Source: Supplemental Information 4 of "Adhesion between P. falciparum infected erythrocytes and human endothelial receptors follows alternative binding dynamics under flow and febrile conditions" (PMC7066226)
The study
The authors pump infected erythrocytes over cultured cells carrying one receptor at a time, under set wall shear stress and temperature, and track them by software. They compare receptors, parasite stages, and erythrocytes with or without knobs (surface protrusions).

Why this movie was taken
The file is numbered, not described. It is probably S3 Movie (knobby trophozoite-stage erythrocytes, 3 dyn/cm²) or S4 Movie (knobby schizont-stage erythrocytes, shear stress not stated); which one is unsure. In both, the cell layer should be CHO-745 hamster cells expressing human CD36 fused to GFP; no fluorescence is evident here. The view is a single grey panel from an inverted microscope. Coloured circles and small labels appear to be the tracking software's overlay on detected particles; the colour code is not explained. Images were acquired every 5 s, but the file contains repeated frames. No clock or scale bar is visible.

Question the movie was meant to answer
How do infected erythrocytes behave when they meet CD36-expressing cells under flow?

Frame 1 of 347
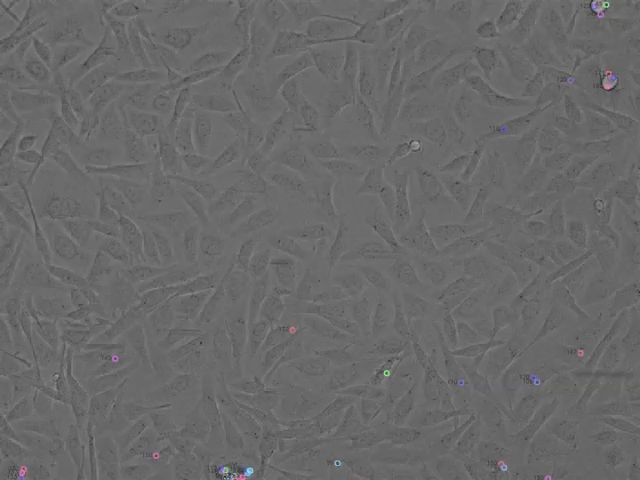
The CHO cells form a near-continuous carpet of flattened, spindle-shaped cells, and they stand in for the wall of a small blood vessel. If this is the CD36 line, each cell displays the human receptor fused to GFP on its surface, while its lack of glycosaminoglycans (known for CHO-745) removes chondroitin sulfate as a competing anchor. The other partner is the infected erythrocyte. From other work, the maturing parasite exports PfEMP1 to the host membrane and clusters it on knobs, where many PfEMP1 variants bind CD36. In patients this holds mature parasites in microvessels, away from clearance by the spleen. The experiment asks whether these bonds form fast enough to catch a cell carried by flow, and whether they then hold it still, let it roll, or release it.

At this moment the assay looks close to its starting state: the carpet is spread and attached, and I cannot identify a settled population of erythrocytes on it. Flow is probably already on, because several short parallel streaks cross the carpet, as erythrocytes moving during the exposure would leave. The few tracked points mostly sit on dark granules in or on CHO cells, or on clumps and rounded bright bodies, which are probably dividing or loosening CHO cells, so they are not evidence of adhesion.

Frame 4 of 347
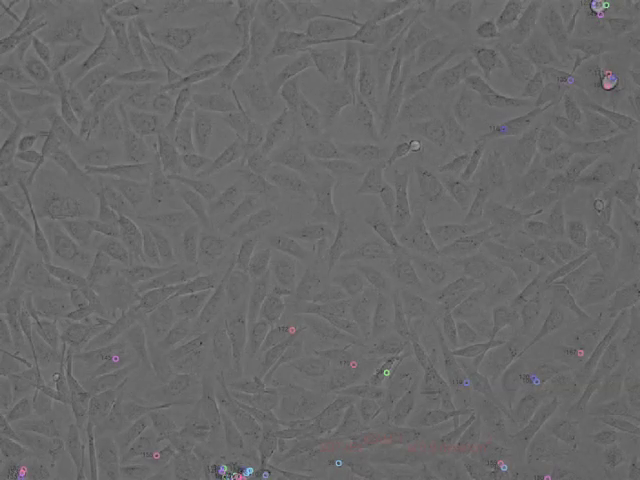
Flow keeps carrying erythrocytes over the carpet, and no capture is yet clear. Short straight streaks, all parallel, lie across the CHO cells at the start and are gone by the end, with others elsewhere. They are probably erythrocytes blurred by moving during the exposure, so the bulk of the suspension passes without binding.

A newly tracked particle beside the granular CHO cell looks like an arrest, but a dark point only about a third of an erythrocyte wide was already there one image earlier. It is more likely a CHO granule that the tracker has just picked up. Another tracked particle, well below that cell, shifts slightly along the streak axis, which could be slow rolling. Most other tracked points stay put, supporting their reading as granules or debris. Repeated frames leave only one real step, probably 5 s.

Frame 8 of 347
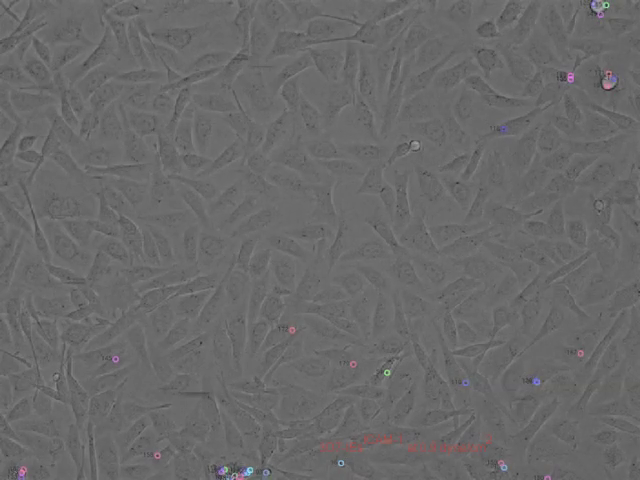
Most erythrocytes still pass the carpet without being caught, while a few tracked particles stay put. The streaks seen before have gone and new ones, parallel to them, lie over other CHO cells, as expected if different erythrocytes were swept through during this exposure. The tracked point beside the granular CHO cell keeps its place, as the granule seen there earlier would, so it says nothing about firm hold. Another particle, below that cell, crept a very short way along the flow axis, probably braked by bonds forming and breaking, although tracker jitter could do this. The site near the large bright rounded CHO cell now draws extra overlapping marks, so an erythrocyte may have been caught there, but the marks hide the body.

A caption now fading in appears to name ICAM-1, so my CD36 reading is doubtful: from other work, some PfEMP1 variants bind ICAM-1 through other domains (DBLβ).

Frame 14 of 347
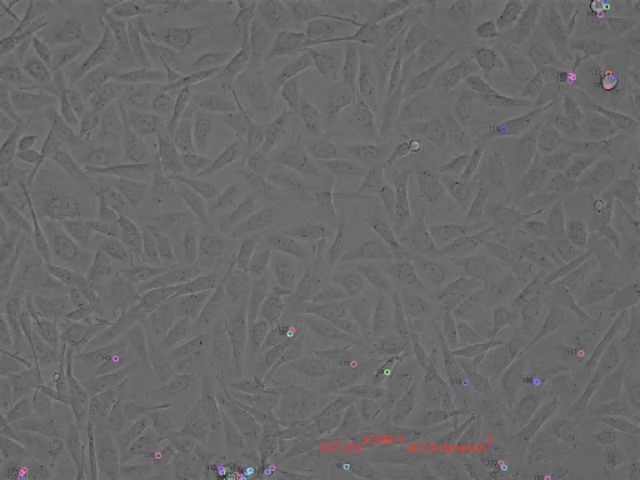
A slow, forward-only creep now stands out from firm hold: the tracked particle below the granular CHO cell moved again along the flow axis, in two small steps of which the second was shorter. Jitter would tend to go back and forth, so this is better evidence of an erythrocyte rolling, probably as rear bonds break and new ones form in front. The points beside the granular cell kept their places. Another mark appeared against an already tracked point upstream of that cell, perhaps a fresh capture or only a second detection. The earlier streaks vanished and a faint one appeared over other CHO cells, so free transit continues.

The caption now reads "3D7-IEs", with ICAM-1 as superscript, at 0.9 dyne/cm². The superscript belongs to the infected erythrocytes: the authors' other captions use that place for parasite stage, knobs or CSA, and related work writes IT4 with superscript ICAM-1 for parasites enriched on ICAM-1-expressing CHO cells (PMC7074740). So these are probably ICAM-1-selected parasites, and an ICAM-1 carpet is likely but not stated. Separate files carry the trophozoite 3 dyne/cm² and schizont captions, so this is neither CD36 experiment I expected.

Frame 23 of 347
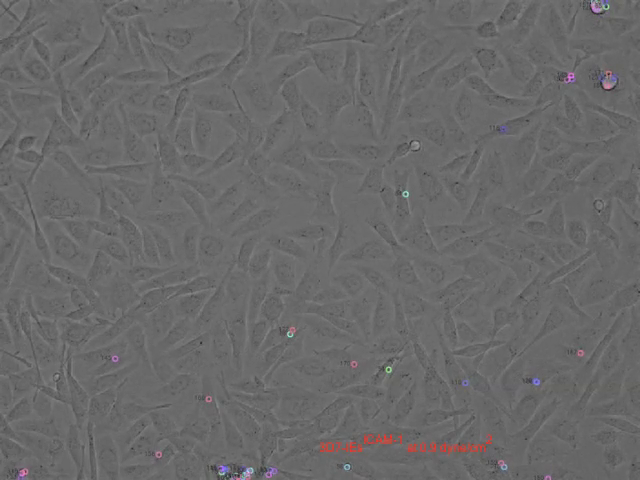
No capture is convincing in this interval: erythrocytes keep passing, leaving fresh streaks along the flow axis, while the new tracked points look like parts of the CHO cells. Two marks appear one after the other on separate CHO cells and each keeps its place once marked. The earlier sits on a cell that was already granular. The later lies on a smooth stretch, but a small dark point is visible there before the mark, so it is probably a granule detected late and not an erythrocyte stopped by PfEMP1–receptor bonds.

The particle below the granular CHO cell barely advanced, so my rolling interpretation is weaker: its bonds may have consolidated, or the earlier steps were only settling. The mark on the granular cell itself drifts steadily but across the flow, more like a granule carried by CHO cell movement than a rolling erythrocyte.

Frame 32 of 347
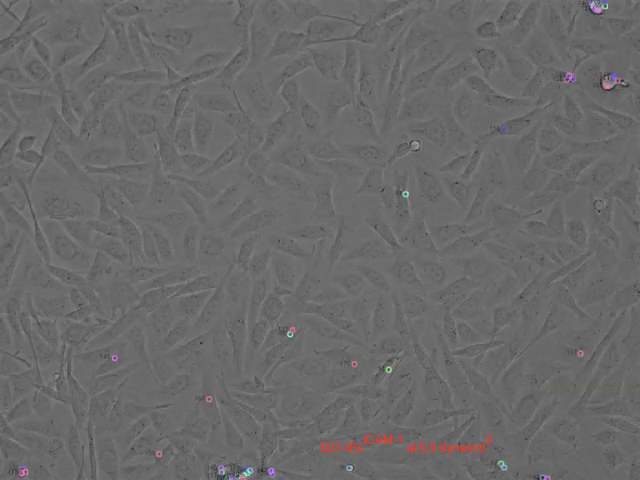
Nothing is clearly released here, and one particle keeps creeping. Two tracked points on separate CHO cells, on nearly the same flow line, lose their marks in the same last step. At the more downstream one a dark point plainly remains, and at the other only a faint point is left, so the tracker probably dropped two small CHO features and no erythrocyte departed. The downstream site had already lost an overlapping mark earlier in the interval, which shows how unstable detection is there.

The particle well below the granular CHO cell again advances slightly along the flow axis, without clear backward steps, so slow rolling regains some support and my suggestion that its bonds had consolidated is weaker. Its pace is still near tracker error. A short streak crosses the carpet and is gone at the end, so free transit continues.

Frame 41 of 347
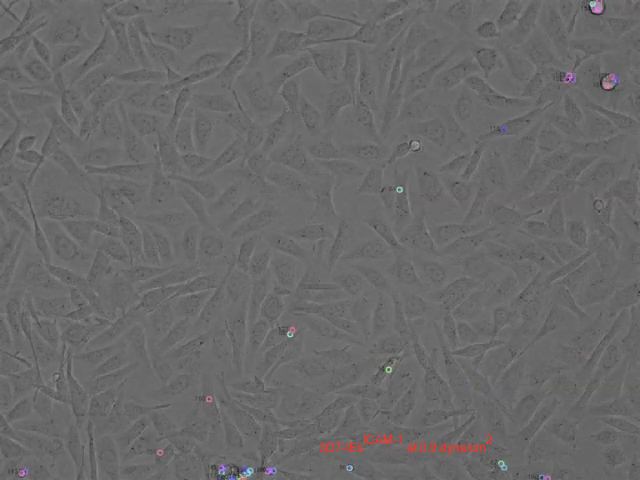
Lost marks again turn out not to be lost erythrocytes. Three tracked points on well-separated CHO cells, including one beside the granular cell, lose their marks one after another, yet a small dark point remains at each site. These points are only about a third as wide as an erythrocyte, so they are most likely CHO granules drifting in and out of detection, and they say nothing about PfEMP1–receptor bonds.

The particle creeping near the lower edge gains only a trace, too little to prove rolling. One mark on a granular CHO cell hops back and forth between two spots, which also fits the tracker switching between granules. Fresh parallel streaks show that free transit continues. On this carpet, then, passage is clear while capture and release are not.

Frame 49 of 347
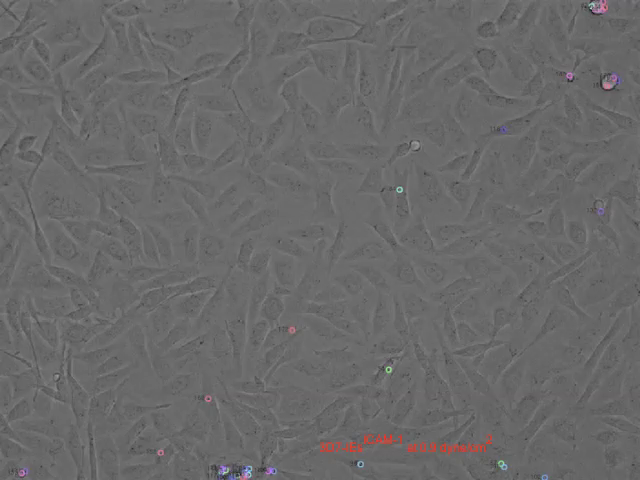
One erythrocyte is now rolling more convincingly: the tracked particle near the lower edge advances along the flow axis in two successive steps, each close to the width of its tracking ring, without going back. My last note judged its creep too small to prove rolling, and that caution can now be relaxed. Unbound erythrocytes still pass as short streaks, so this far slower pace implies braking, probably as trailing PfEMP1–receptor bonds break while new ones form ahead. After the earlier near-pause, this suggests bond number fluctuates. In other flow studies, movement on ICAM-1 depends on the parasite line: one line mostly rolled, while others mostly arrested (PMC3048392), so the behaviour fits ICAM-1 binding without proving it.

A new mark beside a small round body is not a capture, since the dark point it follows was already there. A dark elongated body downstream of a bright rounded cell appears in one image and is gone by the next, perhaps a brief, unstable contact. One mark at the paired site upstream of the granular CHO cell disappears while its partner stays, probably a lost duplicate. Another mark shifts and returns, so it is not rolling.

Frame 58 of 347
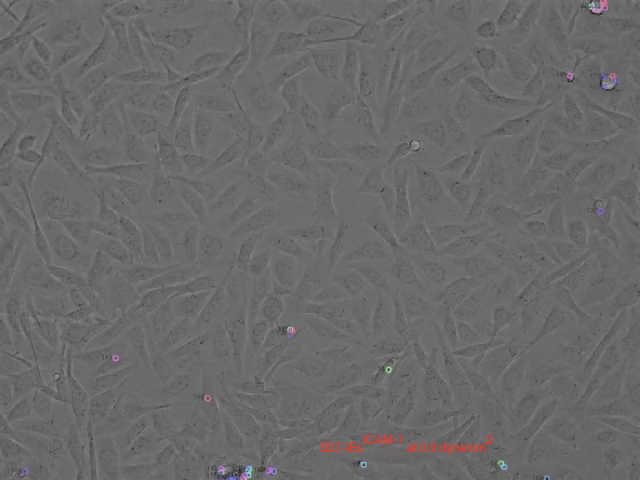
Adhesion is nearly unchanged, with no clear capture or release. Three tracked points on well-separated CHO cells lose their marks, two in the first step and one later. One leaves its dark granules plainly in place, and another sits on an already granular cell, so neither marks bonds breaking; only the third leaves no distinct point. The mark that appears on an upstream cell is no fresh arrest either: it returns to the very spot where a tracked point was lost earlier and where a small dark point stayed visible meanwhile.

The particle near the lower edge moves slightly forward in each step, by less each time, and another tracked point downstream makes a similar small move in the first step. Slow rolling remains plausible, but the slowing fits stop-and-go braking by a fluctuating bond number better than steady rolling. The mark beside the small round body keeps to the dark point that was there before it.

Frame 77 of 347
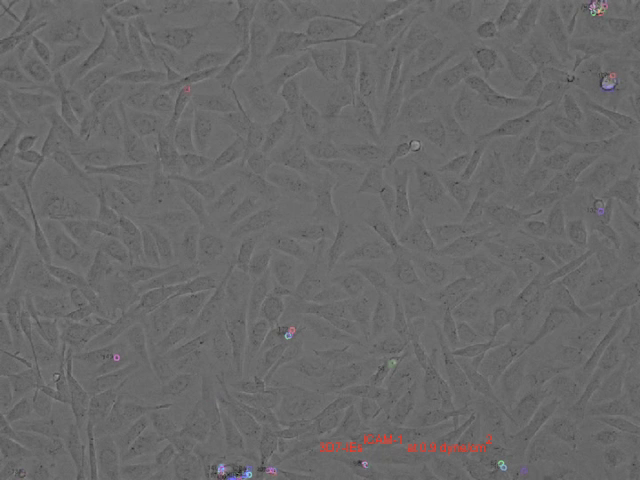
The firmest hold so far shows itself when marks are lost. Near the large bright rounded cell, on its upstream side, the marks disappear early, yet a compact dark body about as wide as an erythrocyte stays at exactly that spot through every later step. It is probably an erythrocyte held by enough PfEMP1–receptor bonds to balance the drag. By contrast, a particle on a smooth part of the carpet loses its mark late, but it was a granule-sized point seen before it was first marked, so its fading is not evidence of bond failure.

The particle near the lower edge barely moves, within tracker error, so any rolling has stalled, perhaps because more bonds now share the load. New marks appear on two separate CHO cells and persist. One lies on a granule already visible and the other on no distinct body, so neither counts as a capture. Passing streaks are hardly seen, although the file now refreshes the carpet so little that faint ones could be lost.

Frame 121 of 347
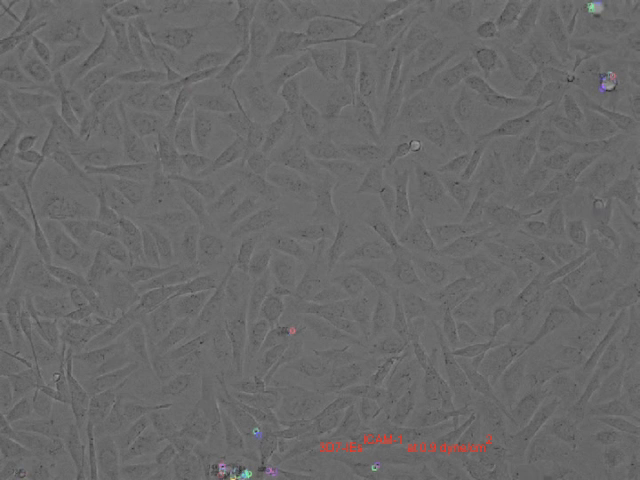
One erythrocyte rolls again while the rest of the carpet shows no clear loss. The particle near the lower edge moves forward early, through about four successive images, by more than one and a half ring widths, and then almost stops. This burst between long pauses supports stop-and-go braking, probably as a few PfEMP1–receptor bonds give way and more then form. The body soon draws two or three overlapping marks, so the number of marks does not count cells.

Tracked marks on several well-separated CHO cells disappear at different times, but most followed granule-sized points seen before marking or dark features of granular cells. The one beside the small round body goes while the body stays. These losses therefore do not measure release. The persistent new site upstream of the rolling particle also began as a small granule visible before its mark, so it is weak evidence of arrest. No passing streak stands out, but the nearly frozen background could hide faint ones.

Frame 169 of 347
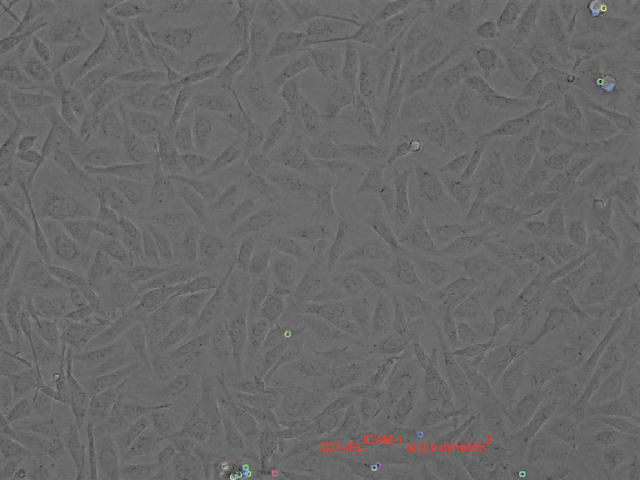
An attached body of erythrocyte size becomes visible upstream of the granular CHO cell, where overlapping marks had hidden it. As the marks go, a compact dark ring about as wide as an erythrocyte emerges beside a thin CHO process, and a new mark follows it with shifts of less than a ring width. The row of dark material that thins away on its upstream side is only the number labels of the old tracks, so no clump detaches. When this erythrocyte arrived is uncertain, but it is held rather than rolling.

A second likely arrest begins near the lower edge, where a new mark appears beside, but not on, a small granule and then keeps its place. Elsewhere the upstream site with two marks loses both, but its granule was there beforehand, so this is not a release. The first rolling particle stays put, so its advance remains stalled.

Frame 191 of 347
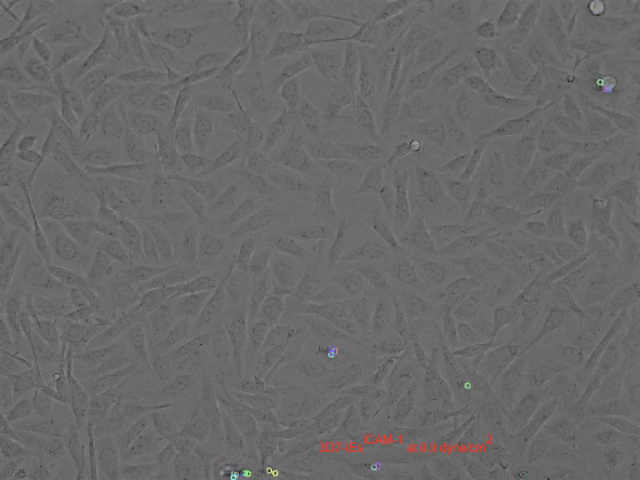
The clearest capture so far occurs on a smooth stretch of carpet: a dark body appears abruptly where nothing was visible one image earlier, and stays through the next. It draws three overlapping marks, but a single held erythrocyte elsewhere has also drawn three, and the dark row on its upstream side is the marks' number labels. One erythrocyte is therefore as likely as a small clump. Between images the marks shift by roughly half a ring width, mainly along the flow axis, which could be the cell settling under drag as its PfEMP1–receptor bonds take load. A streak crosses nearby CHO cells in the capture image, so other traffic still passes.

Upstream, the body beside the thin CHO process loses its mark yet remains in place. Near the lower edge, another body likewise stays after its mark goes, and a second one close by darkens into view. All three probably remain attached. The mark that vanishes early, and the one that appears downstream, both follow granule-sized points seen before marking, so they are neither release nor capture.

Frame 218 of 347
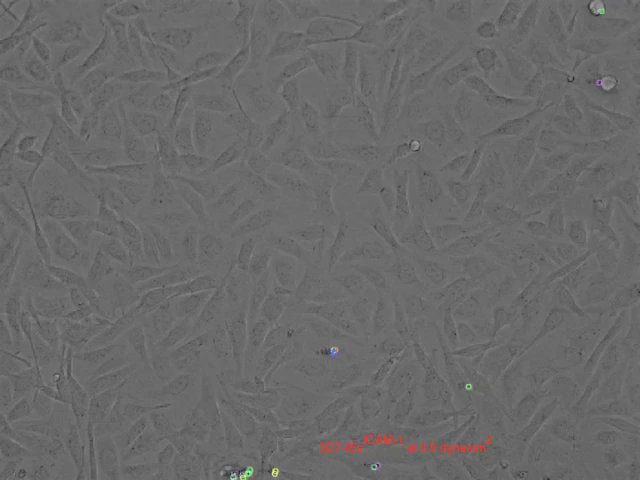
The newly captured body is now firmly held. It stays on the same smooth patch of carpet throughout, and its overlapping marks drift by less than a ring width before settling. This supports a brief adjustment under drag over the start of rolling, probably because PfEMP1–receptor bonds multiplied after first contact. The dark row on its upstream side is still the tracks' number labels, so the number of cells there cannot be counted. The upstream body beside the thin CHO process also stays, without a mark.

Near the lower edge, one of two adjacent marks closes onto the other in the last step. This could be a short slip, but two detections switching on one body would look the same. Two unmarked bodies further along that edge keep their places, as arrested erythrocytes would.

Marks beneath a bright rounded CHO cell disappear together while the cell stays, and on another rounded cell a mark hops from one side to the other. Both look like tracker behaviour at cell edges, not release or rolling.

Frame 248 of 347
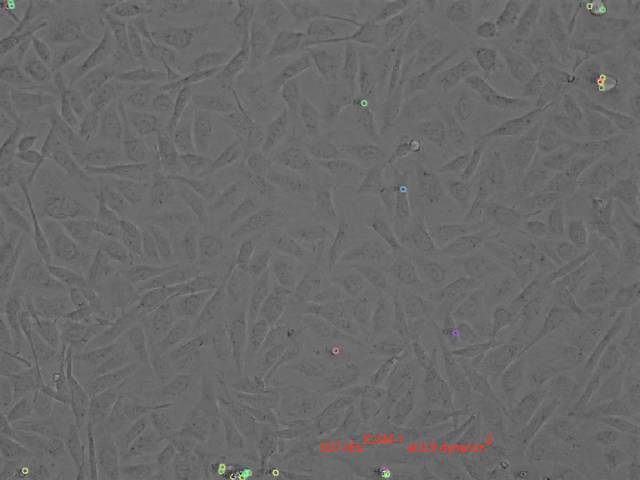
The body captured on the smooth patch stays bound, while the particle near the lower edge slips once more. On the smooth patch three overlapping marks fall to one, and the dark row on their upstream side shrinks with them, because it is their number labels. A compact body remains in place within tracker error throughout, so nothing shows a clump shedding members. Near the lower edge, the particle that rolled earlier moves about a ring width along the flow axis, and as far sideways, over a few images and then stops. This fits a slip and re-arrest, probably as some PfEMP1–receptor bonds fail and others form.

Two marks that appear early on separate CHO cells follow granules visible before, and a later one sits on an already granular cell, so none is a clear capture. The mark downstream of the captured body vanishes in the last step, but it followed a faint granule-sized point and is weak evidence of release. Marks multiplying around a bright rounded cell probably reflect edge detection.

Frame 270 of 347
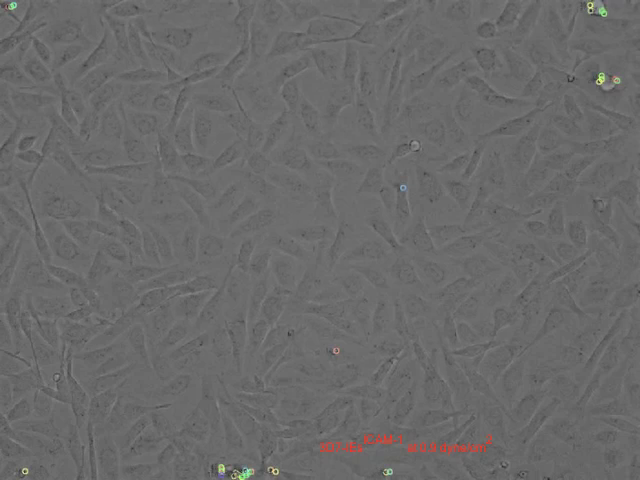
The attached erythrocytes simply hold: no body of erythrocyte size is seen to arrive or leave. The captured body on the smooth patch, the unmarked one beside the thin CHO process and the one near the large bright rounded cell all keep their places, as expected if their PfEMP1–receptor bonds balance this weak drag.

Two tracked points lose their marks in the first few images, one on a thin CHO cell upstream in the field and one on the smooth carpet. Granule-sized points lay at both sites before they were marked, and a dark feature is still visible at the second, so these are poor evidence of release. The mark below the small rounded CHO cell wobbles back and forth over a granular cell, more like detection switching than adhesion. The particle near the lower edge is surrounded by several marks that rearrange, but makes no sustained advance. Marks rearranging around the large bright cell do not show rolling.

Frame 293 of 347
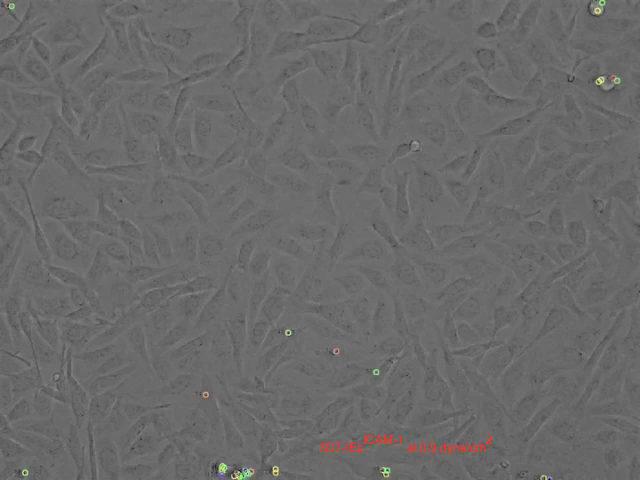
Attachment stays steady, because the changes in tracking do not match changes in bodies. Three tracked particles appear one after another on separate CHO cells. The first is the erythrocyte-sized body beside the thin CHO process, already there unmarked when the interval began. The second sits on a small dark granule visible in the images before it. The third appears only in the last image, on a dark feature beside the granular cell. None is a new capture. The body on the smooth patch, between the first and third, keeps its place within tracker error, as it would if PfEMP1–receptor bonds balanced the weak drag.

The mark below the small rounded CHO cell vanishes in a single step, but that cell was granular before and its dark granules remain, so this is not a bond failing. A faint streak over the carpet at the end suggests that other erythrocytes still pass unbound.

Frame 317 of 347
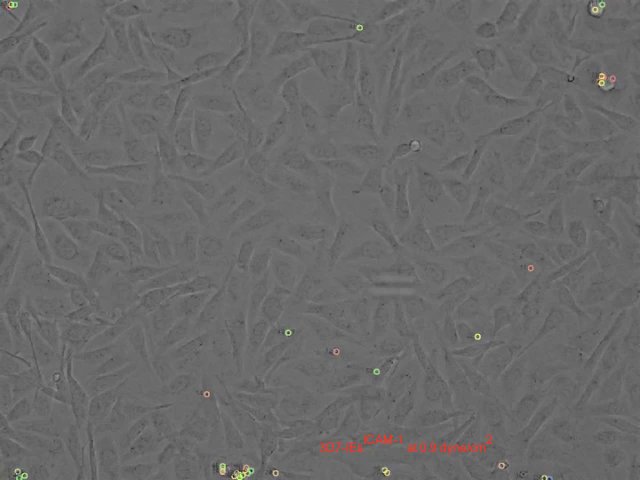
Stationary arrest continues, with no rolling or clear release on the smooth carpet. The two erythrocyte-sized bodies there, on the smooth patch and beside the thin CHO process, stay within tracker error. Two other tracked points also hold, but one is a granule and the other a dark feature beside the granular cell, so they do not test adhesion. Among new sites, the best capture candidate appears midway on a separate CHO cell, where no body was evident, and then stays put, as if PfEMP1–receptor bonds formed fast enough to balance the drag. Its mark hides its size, so it could still be small debris. Another persists where CHO cell processes meet, so it may be a cell feature. The mark on the small round body near the lower edge is only late detection, and one beside granules comes too late to test.

Capture remains selective: a sharp dark body beyond the small bright cell lasts one image, probably a failed contact or slow passage. Broad paired bands at the end suggest a larger body or clump passing unbound.

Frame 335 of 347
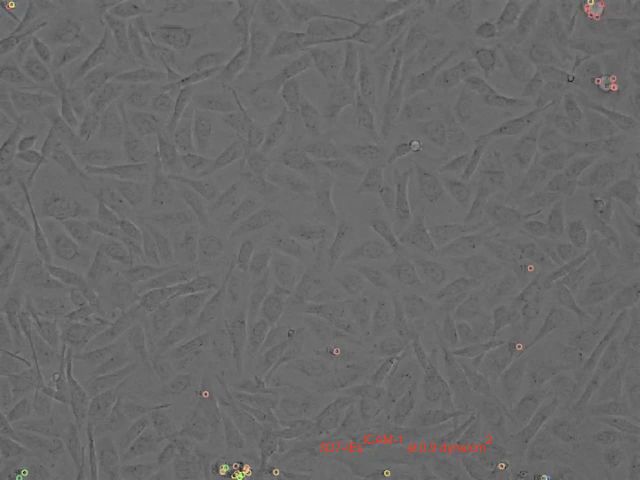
The erythrocyte-sized bodies stay attached while several marks come and go. Beside the thin CHO process a mark is lost, but its dark body remains exactly in place, so nothing detached; the body on the smooth patch also holds. The best release candidate is the last interval's newcomer, which keeps its place and then loses its mark in the final step, leaving at most a faint trace. Its last PfEMP1–receptor bonds may have failed, but no erythrocyte-sized body was ever resolved under the mark.

Other lost marks are weaker evidence. One beside the granular cell first hopped more than a ring width and returned, which suggests the tracker switched between granules. The mark where CHO cell processes meet also goes, but the dark cell feature stays. A particle newly marked near a CHO process lies on small dark points that were there before, so it is not a clear capture. The broad bands disappear within one image, supporting unbound passage, and short streaks show that other erythrocytes still pass freely.

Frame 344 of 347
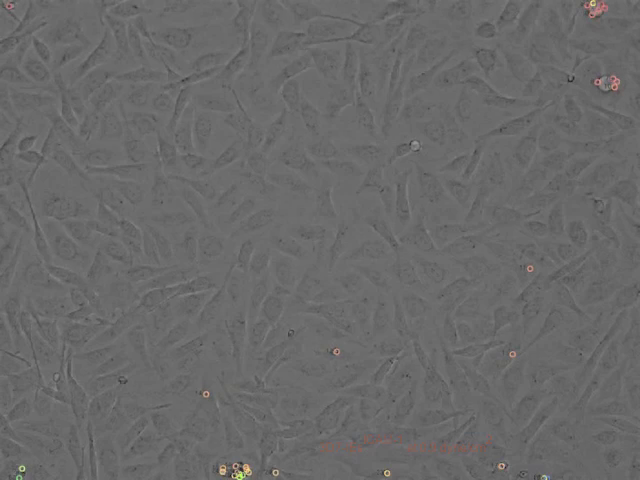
One new capture is clear and older holds persist, so the carpet gains an attached body by stationary arrest. Midway through, a dark, ring-shaped body as wide as an erythrocyte appears abruptly on the carpet, well upstream of the body on the smooth patch, where none was evident, and is still there in the last image. It carries no tracking mark, so the tracker misses captures as well as inventing them. Its hold is only briefly tested.

The body on the smooth patch stays within tracker error, as expected if enough receptor bonds balance the drag. Two other tracked points also stay, but they follow granules seen before marking. A fourth, near the elongated cell process, holds through most of the interval, then jumps more than a ring width in the last step. The move is diagonal to the flow axis given by a brief streak nearby, so the tracker probably switched to another small dark point. The streak vanishes by the end, consistent with continued free passage.

